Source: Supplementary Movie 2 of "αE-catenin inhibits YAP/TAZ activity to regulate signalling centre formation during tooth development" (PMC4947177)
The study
The authors delete Ctnna1 (αE-catenin) in the dental epithelium of mouse embryos and examine incisor development, including how the epithelium and the neighbouring mesenchyme interact.

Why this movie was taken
It is the control in a co-culture assay, with automated Imaris cell tracking laid over Supplementary Movie 1. Mesenchymal cells from the E11 first pharyngeal arch, expressing histone H2B-GFP (green nuclei), were grown as a monolayer; freshly isolated E12 control dental epithelium, which has no GFP, was laid on top. Imaging began after overnight attachment. Single confocal view; the epithelium is not labelled in the frames. Red dots appear to mark tracked cells and white arrows their displacement over the track (not explained in the paper); the arrows are already present in the first frame. Colour bar: time. Scale bar 100 µm. Methods: one image every 4 min for 24 h. The printed clock (0 to 2 min 34 s, 155 frames) does not fit this and probably counts frames, so the true span is unsure.

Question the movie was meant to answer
How do individual mesenchymal cells move, and in which directions, when cultured with control dental epithelium?

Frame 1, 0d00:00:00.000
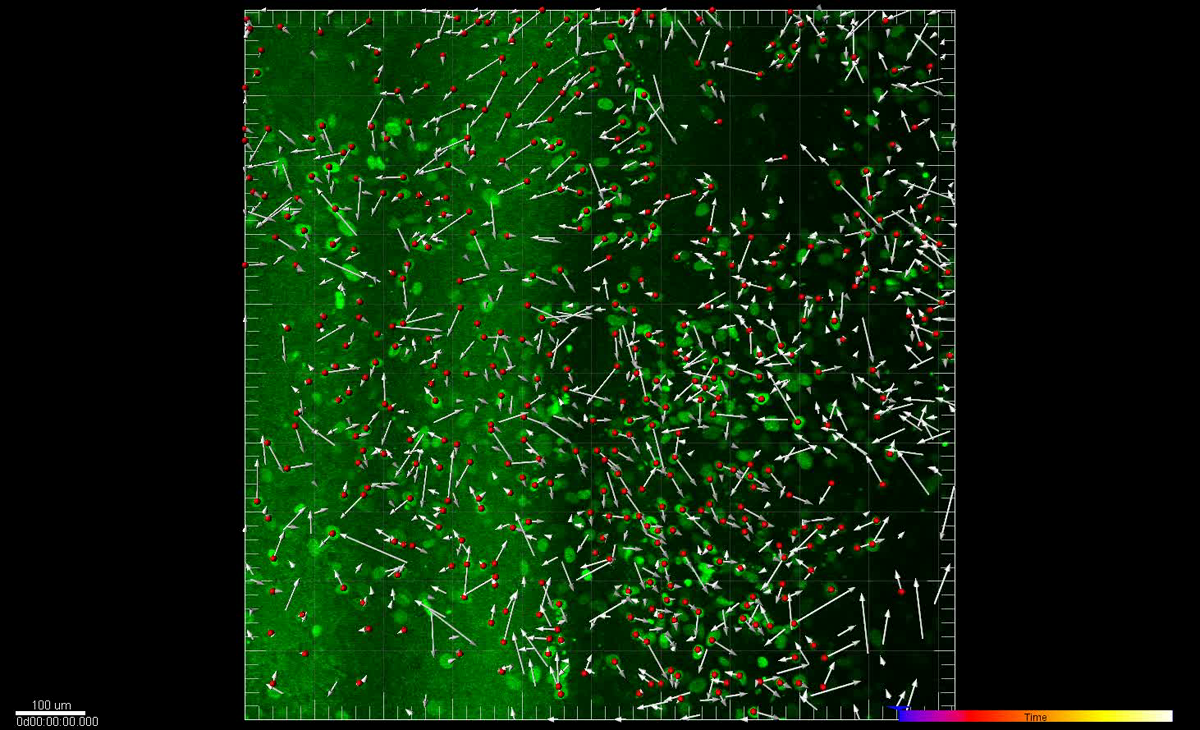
Two tissues that build a tooth together have been recombined in a dish. E11 first-arch mesenchymal cells form a monolayer whose nuclei carry H2B-GFP, and E12 dental epithelium with intact αE-catenin lies on top. In the embryo, this epithelium secretes Fgf, Bmp, Shh and Wnt signals, and nearby mesenchyme condenses around the tooth bud. Other work suggests Fgf8 attracts these cells while Sema3f repels them. αE-catenin couples epithelial cadherins to actin and restrains YAP, so deleting it could alter what the epithelium signals. This control shows how mesenchyme moves when that tissue is normal.

After overnight attachment, the mesenchyme is already populated unevenly: nuclei crowd through the middle and lower part of the layer and thin out in patches toward one side. Most are separate, smooth ovals, as expected of intact interphase cells. The diffuse glow over half the field cannot be taken as the epithelium, which has no GFP; it is probably background or out-of-focus light, and it makes nuclei there harder to judge.

The arrows probably summarise whole tracks, so they preview later movement rather than record motion so far. Neighbours share headings in some patches, but lengths and directions vary widely, with no single point of convergence evident. With the epithelium unseen, attraction toward it cannot yet be judged.

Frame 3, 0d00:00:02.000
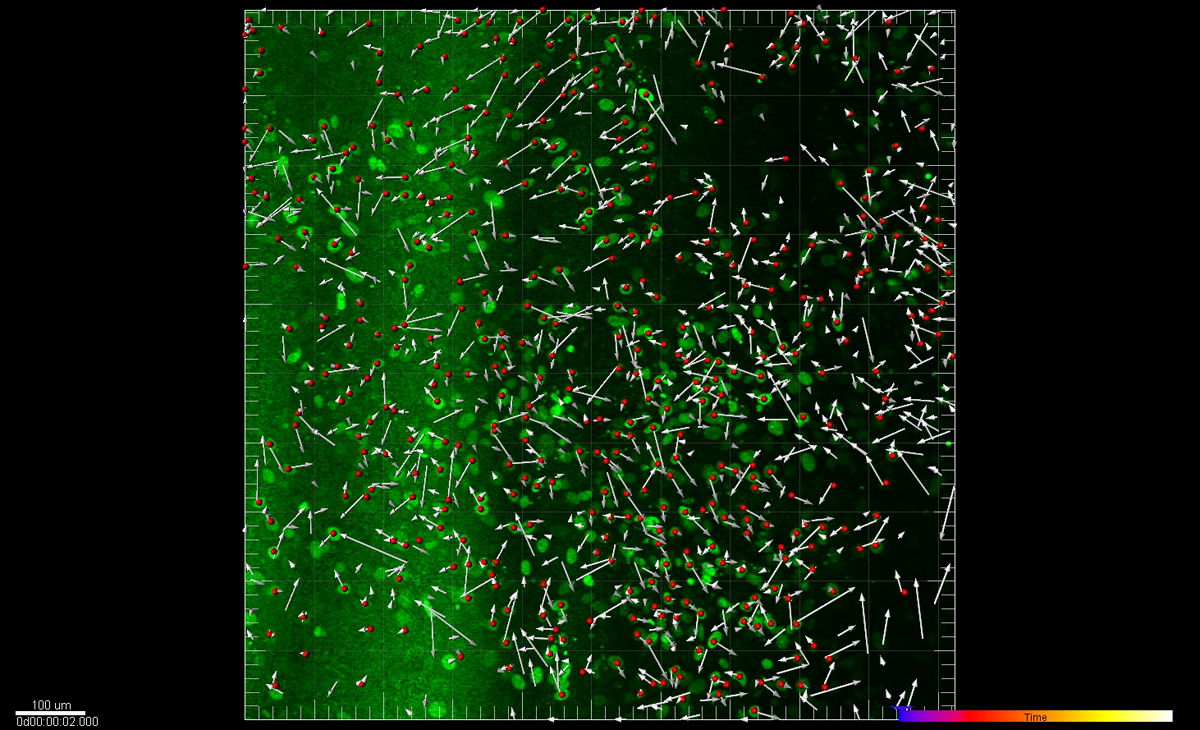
The mesenchymal cells hardly relocate over these two frame steps, yet at least two of them divide. One in the left part of the layer and one in the crowded region go from a single condensed chromatin mass to two daughter sets that draw apart, as sister chromosomes do in anaphase. The culture is therefore growing as well as adjusting its positions.

Tracked nuclei shift by only about 3 µm, and much of that is a small shift shared by the whole field, so there is no real migration or condensation yet. In a crawling mesenchymal cell, protrusions form first and actomyosin then pulls the bulky nucleus along, so H2B-GFP reports net movement late and cannot show the leading edge. Cells may already be probing their surroundings unseen.

The diffuse glow has withdrawn from a strip of the monolayer, revealing nuclei more sharply, yet they have not travelled with its edge. This supports the earlier reading that it is background, not epithelium, and means the clearer nuclei are neither newly arrived cells nor new H2B-GFP expression.

The arrows stay fixed while the cells have barely moved, strengthening the view that they summarise whole tracks. A response to the epithelium still cannot be judged.

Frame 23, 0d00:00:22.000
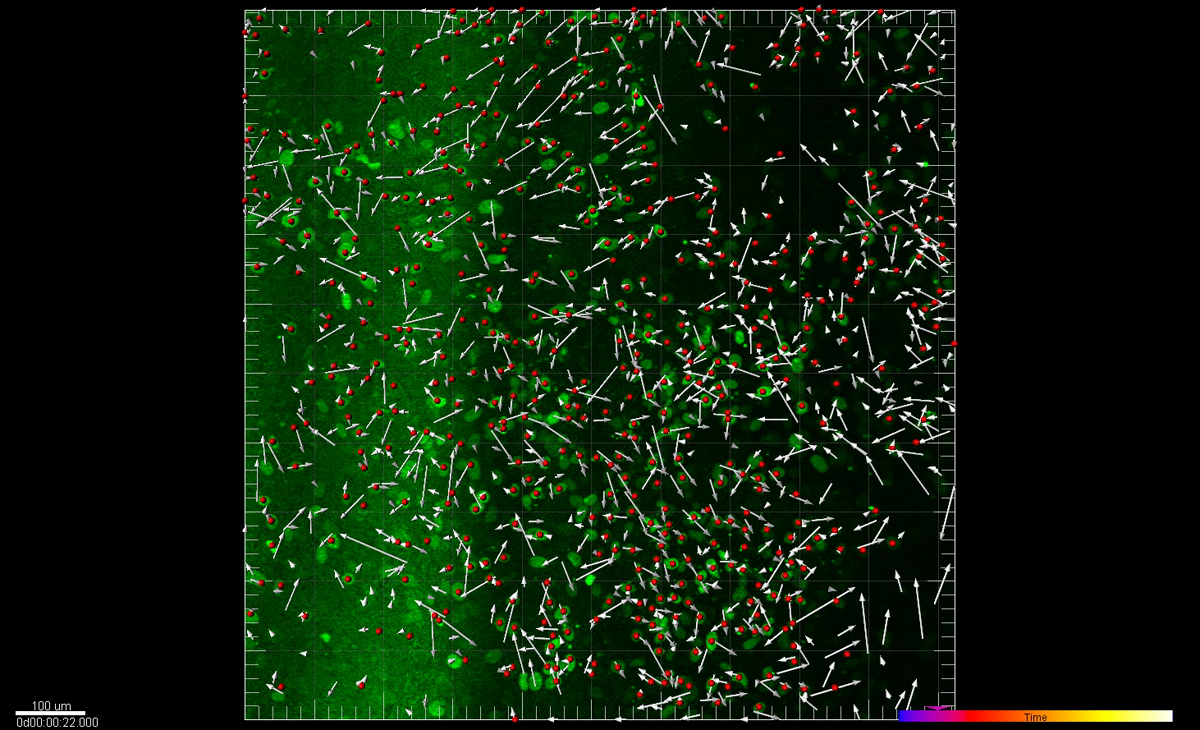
The mesenchymal cells are multiplying while they crawl. At least ten nuclei in this interval condense, gather their chromosomes into a bright plate and split into two. One low in the crowded region shows loose chromosomes by 0:08, a compact plate by 0:10 and two separating daughters at 0:11. Such divisions take three to five frames from loose chromosomes to anaphase. That would be only about 15 minutes at 4 minutes a frame, but about half an hour if the 155 frames span the 24 h of filming (roughly 9 minutes each). The second is more usual for mammalian cells, so the longer spacing is probably right and speeds are correspondingly low.

Movement is slow and individual. A typical tracked nucleus shifts about 8 µm, half its length or less, one in ten goes beyond 18 µm, and a few reach 30-35 µm, in differing directions. Adhesions must repeatedly form, pull and release, and neighbours probably obstruct one another where the layer is crowded. That region has not condensed and the sparse upper patch remains largely unfilled, so no collective response to the epithelium is evident.

A cluster of small, very bright chromatin fragments comes into view at the right border, as a dying cell would leave; no membrane or caspase marker confirms this. Several obvious nuclei carry no dot and many dots lie over faint ones, so the tracks sample the population imperfectly.

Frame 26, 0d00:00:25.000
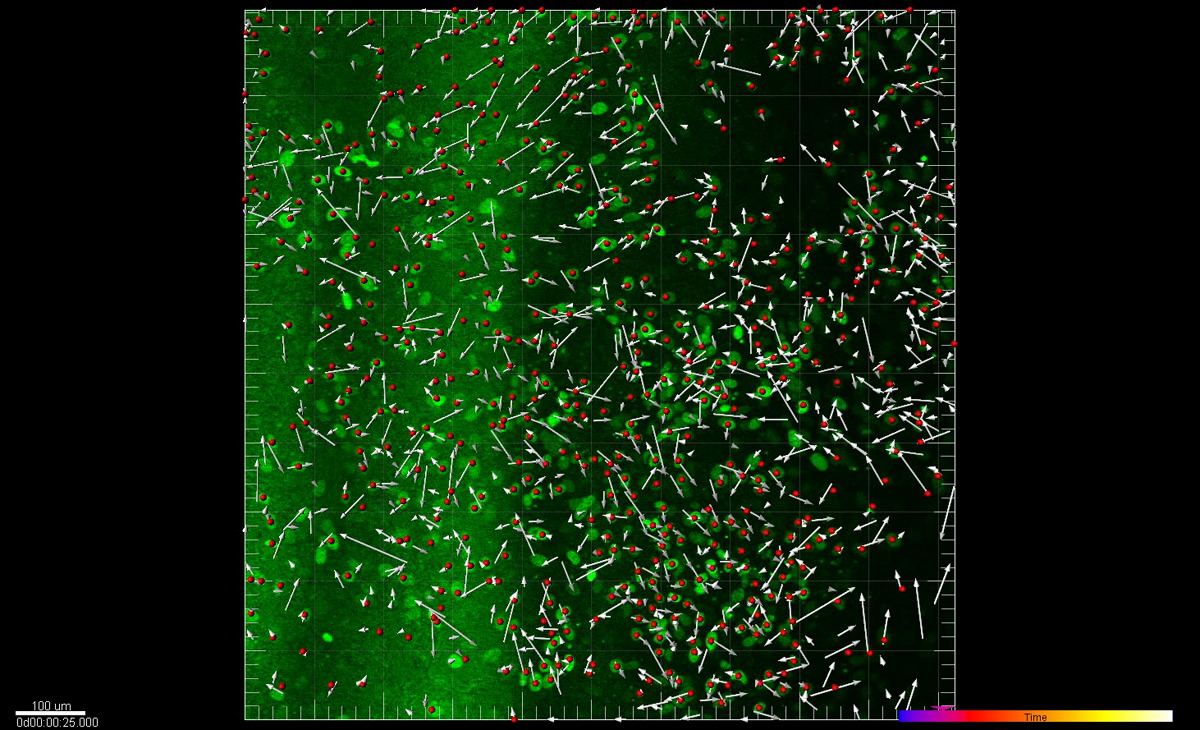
The mesenchymal cells hold their positions over these three frame steps while some prepare to divide. One cell in the left half and one in the upper part of the crowded region turn smooth nuclei into loose, bright chromosomes and then gather them into a narrow plate, the usual sequence from prometaphase to metaphase. Neither has clearly split yet.

Tracked nuclei shift by only about 2-3 µm and keep the same neighbours, the crowded region grows no denser, and the sparse upper patch stays open. This is probably too short for slow cycles of protrusion, adhesion and contraction to carry a nucleus far. The pause therefore does not mean the cells have stopped crawling, nor that they ignore the epithelium.

The isolated small, bright nucleus in the lower left also stays put and does not split. It keeps a smooth outline with no chromosome arms, so a compact interphase nucleus or a shrunken dying one fits better than mitosis. The bright curved body in the upper left is longer than neighbouring nuclei and pinched in the middle, which fits two touching or deformed nuclei better than a single metaphase plate.

The glow has spread back over nuclei that stay put, so their changing clarity does not report H2B-GFP levels.

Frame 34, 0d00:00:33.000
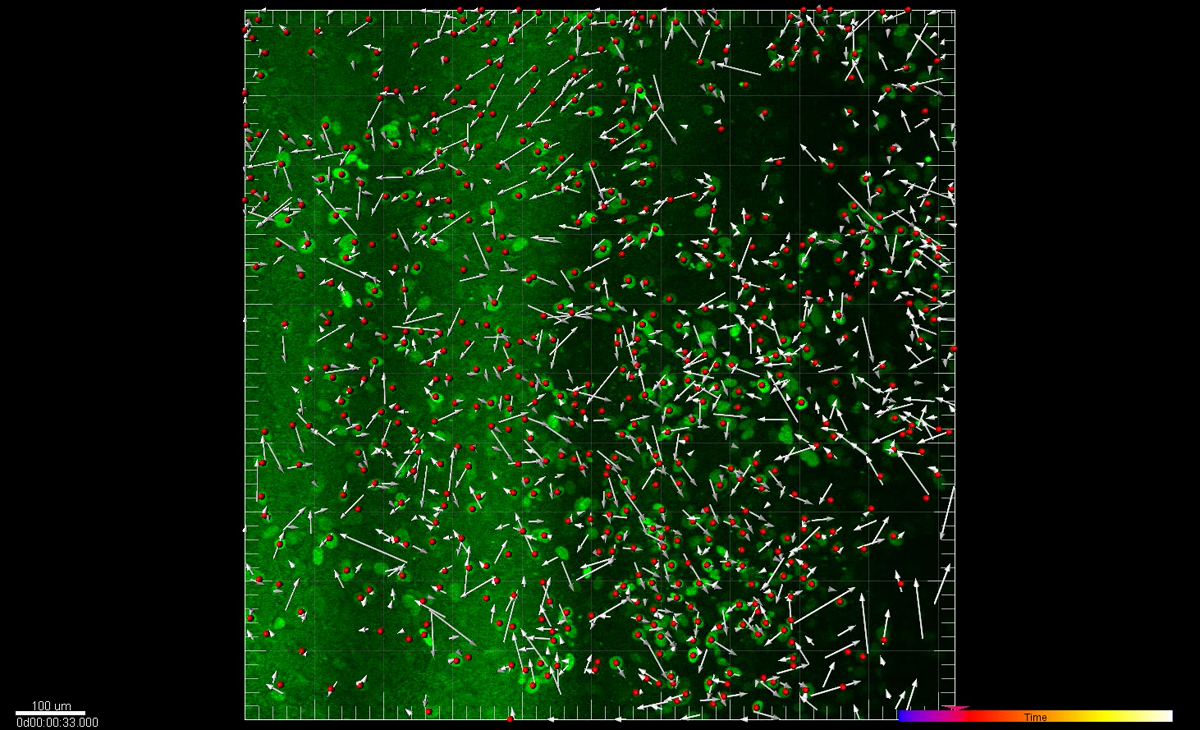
One mesenchymal-layer cell breaks from rest into fast migration. The isolated small, bright nucleus in the lower left, still until about 0:28, stretches along its path and moves roughly 70 µm toward the left border in five frames, passing a slower neighbour, then rounds up again. At about 9 minutes a frame this is around 1.5 µm/min (about 3.5 at 4 minutes), several times the usual crawl. Its smooth movement and recovery of shape weaken the idea that it was mitotic or already dead. It could be a loosely attached mesenchymal cell or a different, more motile cell type, such as a macrophage carried over from the arch; the marker cannot tell these apart. It carries no dot, so tracking misses it.

Elsewhere movement is slow. Two neighbouring nuclei at the right edge of the crowded region shift together by about 15 µm toward its centre, near 0.2 µm/min, while most tracked nuclei move less than 5 µm. Moving as neighbours could reflect cell contacts or a shared local cue, but the crowded region grows no denser and the sparse upper patch stays open.

The two cells that had assembled chromosome plates separate their daughters at about 0:27, so those were true mitoses. The long curved body in the upper left resolves into two shorter bodies, as expected of touching nuclei.

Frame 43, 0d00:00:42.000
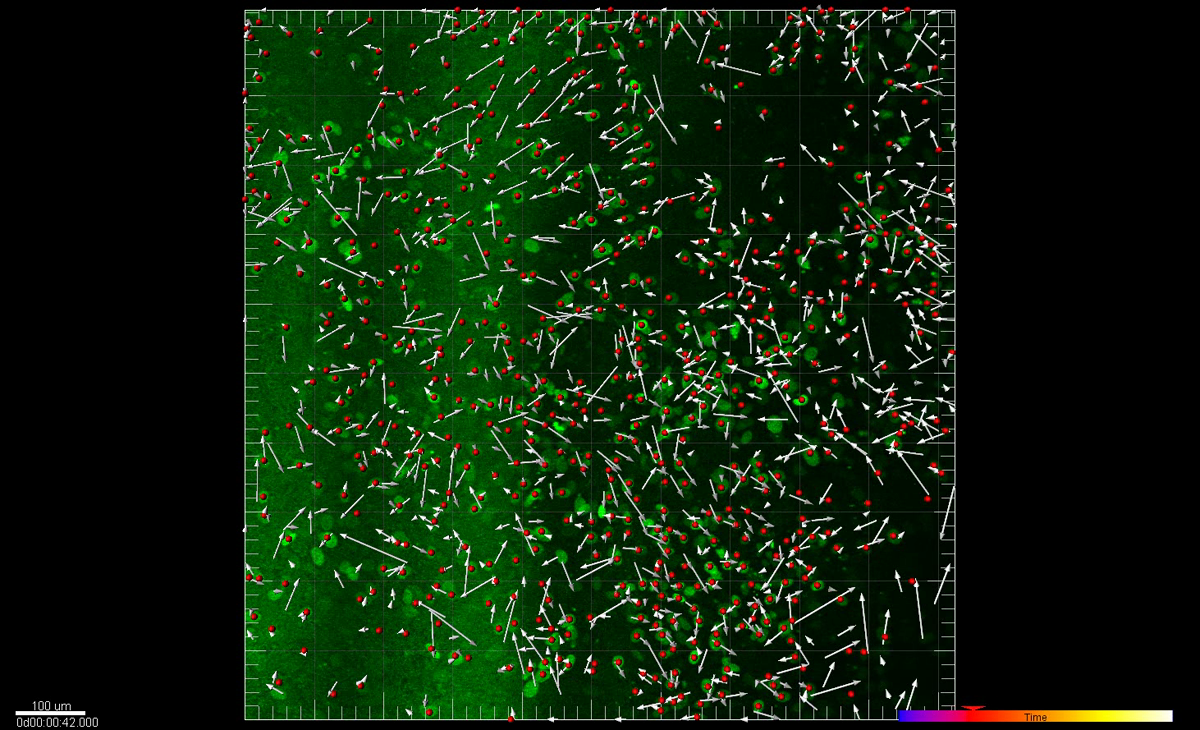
Several mesenchymal cells complete mitosis while the layer keeps its layout. At least five nuclei, spread between both sides of the field and the crowded region, condense and split into two separating daughters. In the upper left, a dim nucleus beside the touching pair breaks into loose chromosomes by 0:38 and forms a plate by 0:42. A compact bright nucleus beneath the upper-middle cells follows the same course and is also a plate by the end, so it is condensed mitotic chromatin rather than a dying nucleus. The divisions are scattered, so nothing suggests that growth is concentrated at one place near the epithelium.

Crawling remains mostly individual, and partnerships can be short-lived. Of the two neighbours that had shifted together at the right edge of the crowded region, one moves on by roughly 20 µm while the other barely moves. This weakens the idea of a lasting contact or shared cue holding them to one course. At about 9 minutes a frame the mover travels near 0.25 µm/min.

The fast cell in the lower left has slowed: its nucleus, dimmer and rounder, edges on near the left border. Crowding has not increased and the sparse upper patch stays open, so any epithelial attraction remains unresolved.

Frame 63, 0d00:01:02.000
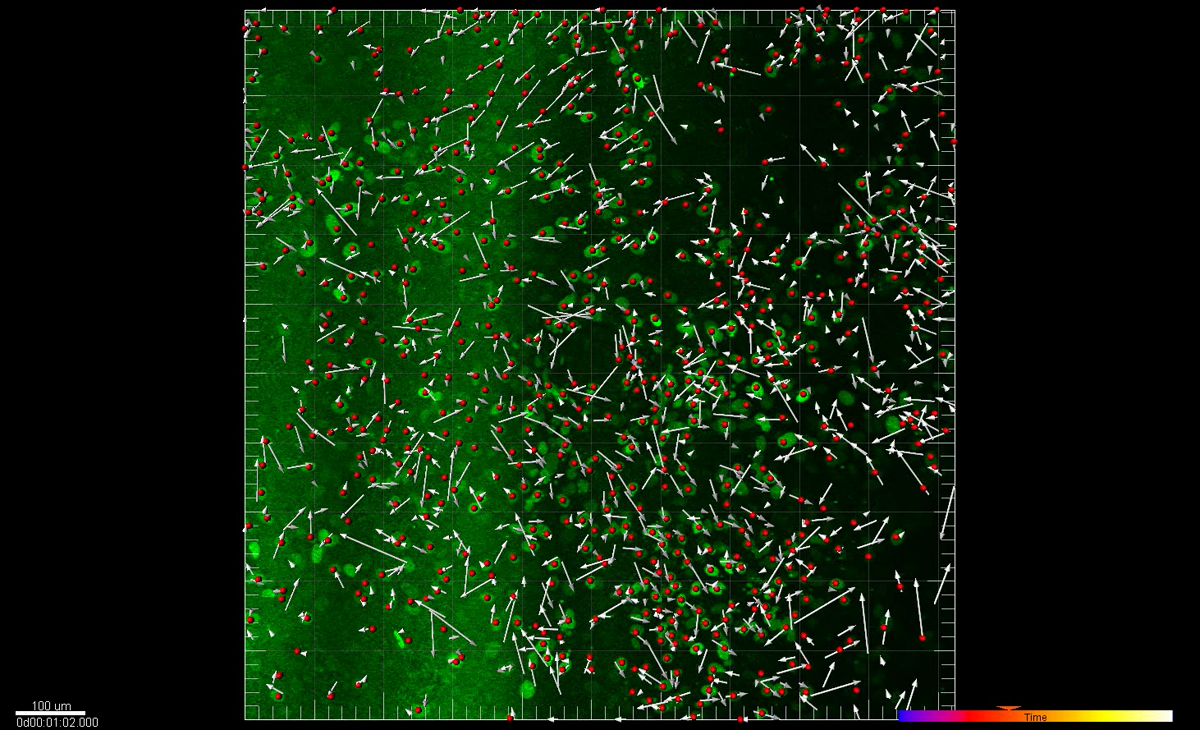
Mesenchymal cells divide repeatedly without gathering. At least ten anaphases are visible in this interval, in the upper left, upper middle, crowded region and right side. The two cells that had formed plates beneath the upper-middle cells and in the upper left separate their daughters at 0:43-0:44, which confirms them as mitoses. In mitosis H2B-GFP is packed into condensed chromosomes, so the nucleus brightens sharply; the daughters then dim and round up as chromatin decondenses, without any loss of protein.

At the left side of the crowded region, the two compact bright nuclei seen side by side are not sisters. One is a parent whose chromosomes loosen by about 0:47 and part into two daughters at 0:51. The other is a smooth, compact nucleus that stays single and moves away.

Cells also keep exchanging positions slowly. A labelled nucleus on the lower right edge of the crowded region moves outward by roughly 25 µm, about 0.15 µm/min at 9 minutes a frame, while tracked nuclei typically shift about 8 µm. Cells probably differ in how often their adhesions release and in how much room neighbours leave them. The sparse upper patch stays open, so a long-range pull is not evident, though local epithelial effects remain possible.

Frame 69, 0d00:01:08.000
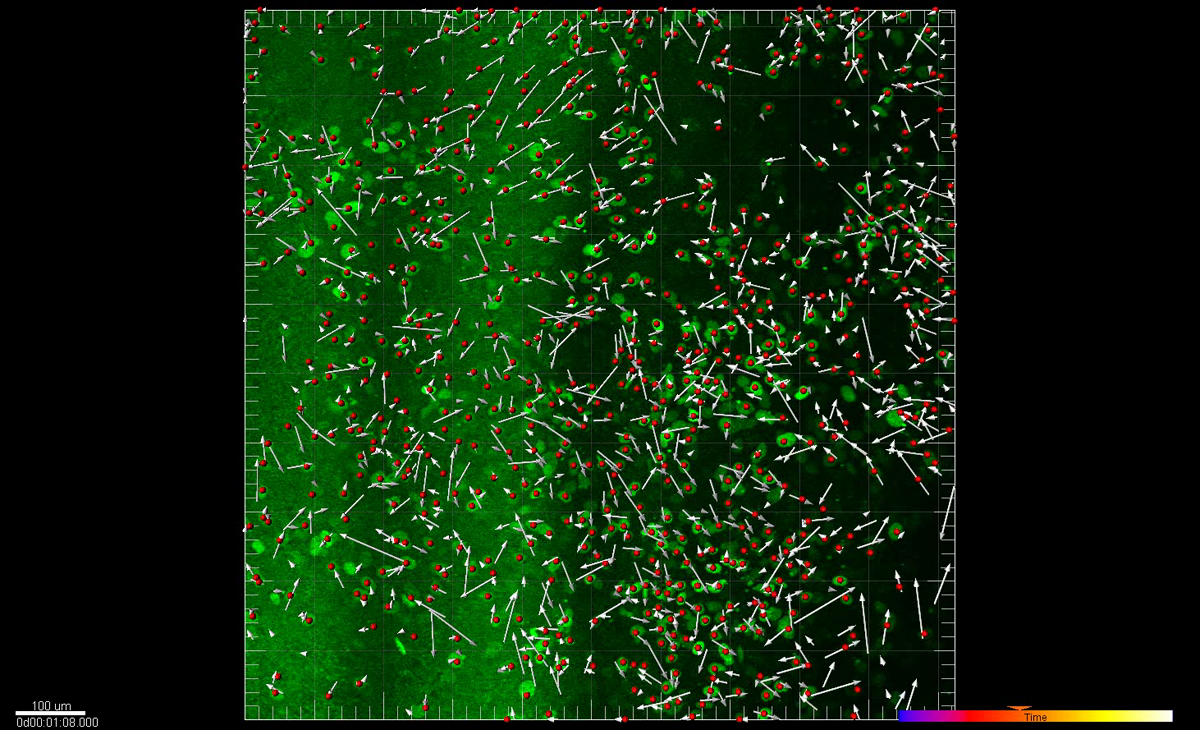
The mesenchymal cells mostly hold their places, each probably gripped by its adhesions and hemmed in by neighbours, while a few divide. At least two nuclei on the right, one above the crowded region and one nearer the border, line up their chromosomes and split at about 1:05. Tracked nuclei typically shift 3-4 µm in this interval, and two nuclei right of the crowded region move only some 5-8 µm. At about 9 minutes a frame that is near 0.1 µm/min. The dense region does not tighten and the sparse upper patch stays open, so the layer still shows no group-wide movement toward or away from the unseen epithelium.

A slender bright nucleus near the lower left keeps its bar shape and does not split. The dividing cells of this same layer stay aligned as a plate for only one to three frames, so a bar lasting all six frame steps is unlikely to be an ordinary metaphase. An interphase nucleus stretched along a spindle-shaped cell, an arrested mitosis or a shrunken dying nucleus fits better.

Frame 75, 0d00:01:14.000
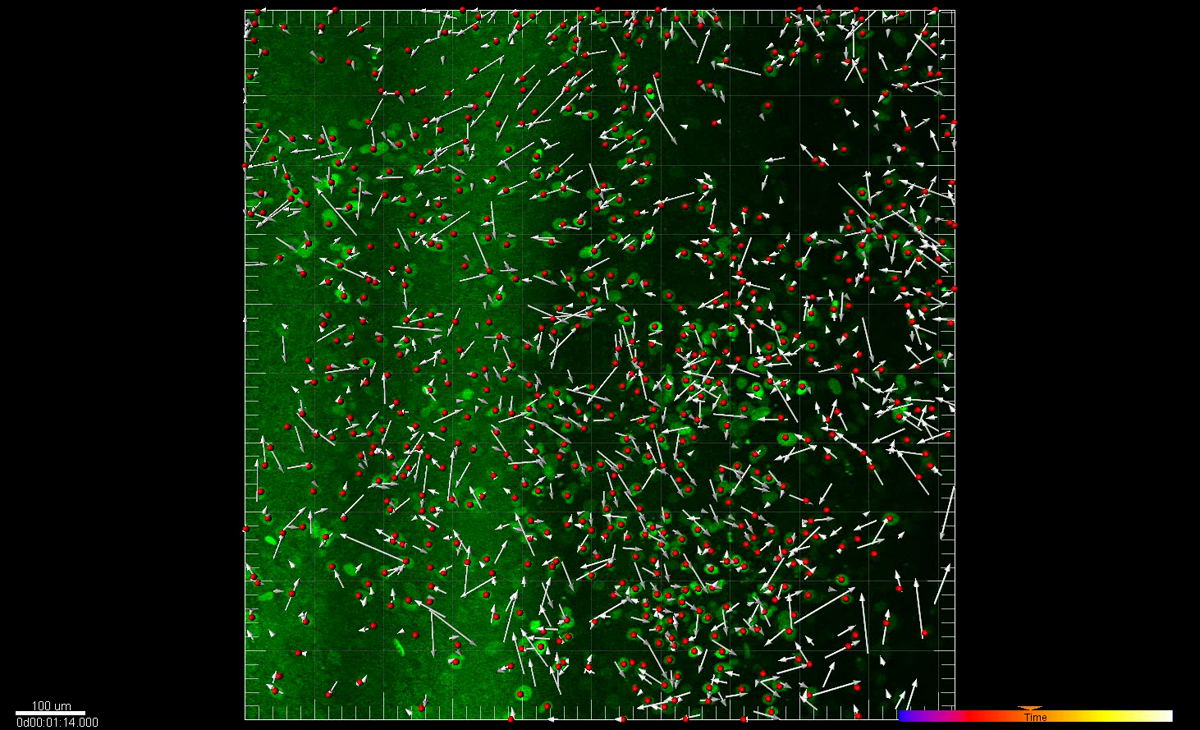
The mesenchymal cells continue to crawl singly, a few well ahead of the rest, and mitosis continues among them. In the middle of the crowded region a nucleus condenses at about 1:08, forms a plate and separates into two daughters at 1:11, and another divides near the right border. Daughters add nuclei locally, but too few to make the region visibly denser.

A labelled nucleus at the lower right of the crowded region moves roughly 15-20 µm toward the gap beside it, and a bright nucleus at the left margin moves about as far inward, while most clear nuclei stay near their places. At about 9 minutes a frame, that is 0.3-0.4 µm/min, the quicker end of ordinary crawling here. The movers do not share a heading and neighbours do not follow, so each cell's own protrusion and adhesion cycle, plus the room it has, probably sets its path. The sparse upper patch remains open.

The left-margin nucleus also kinks and narrows as it moves, as a nucleus squeezed along a stretched cell body would.

The slender bar-shaped nucleus still has not split, well beyond the one to three frames for which dividing cells here stay aligned. A stretched interphase nucleus, a dying cell or a mitotic arrest fits better than ordinary metaphase.

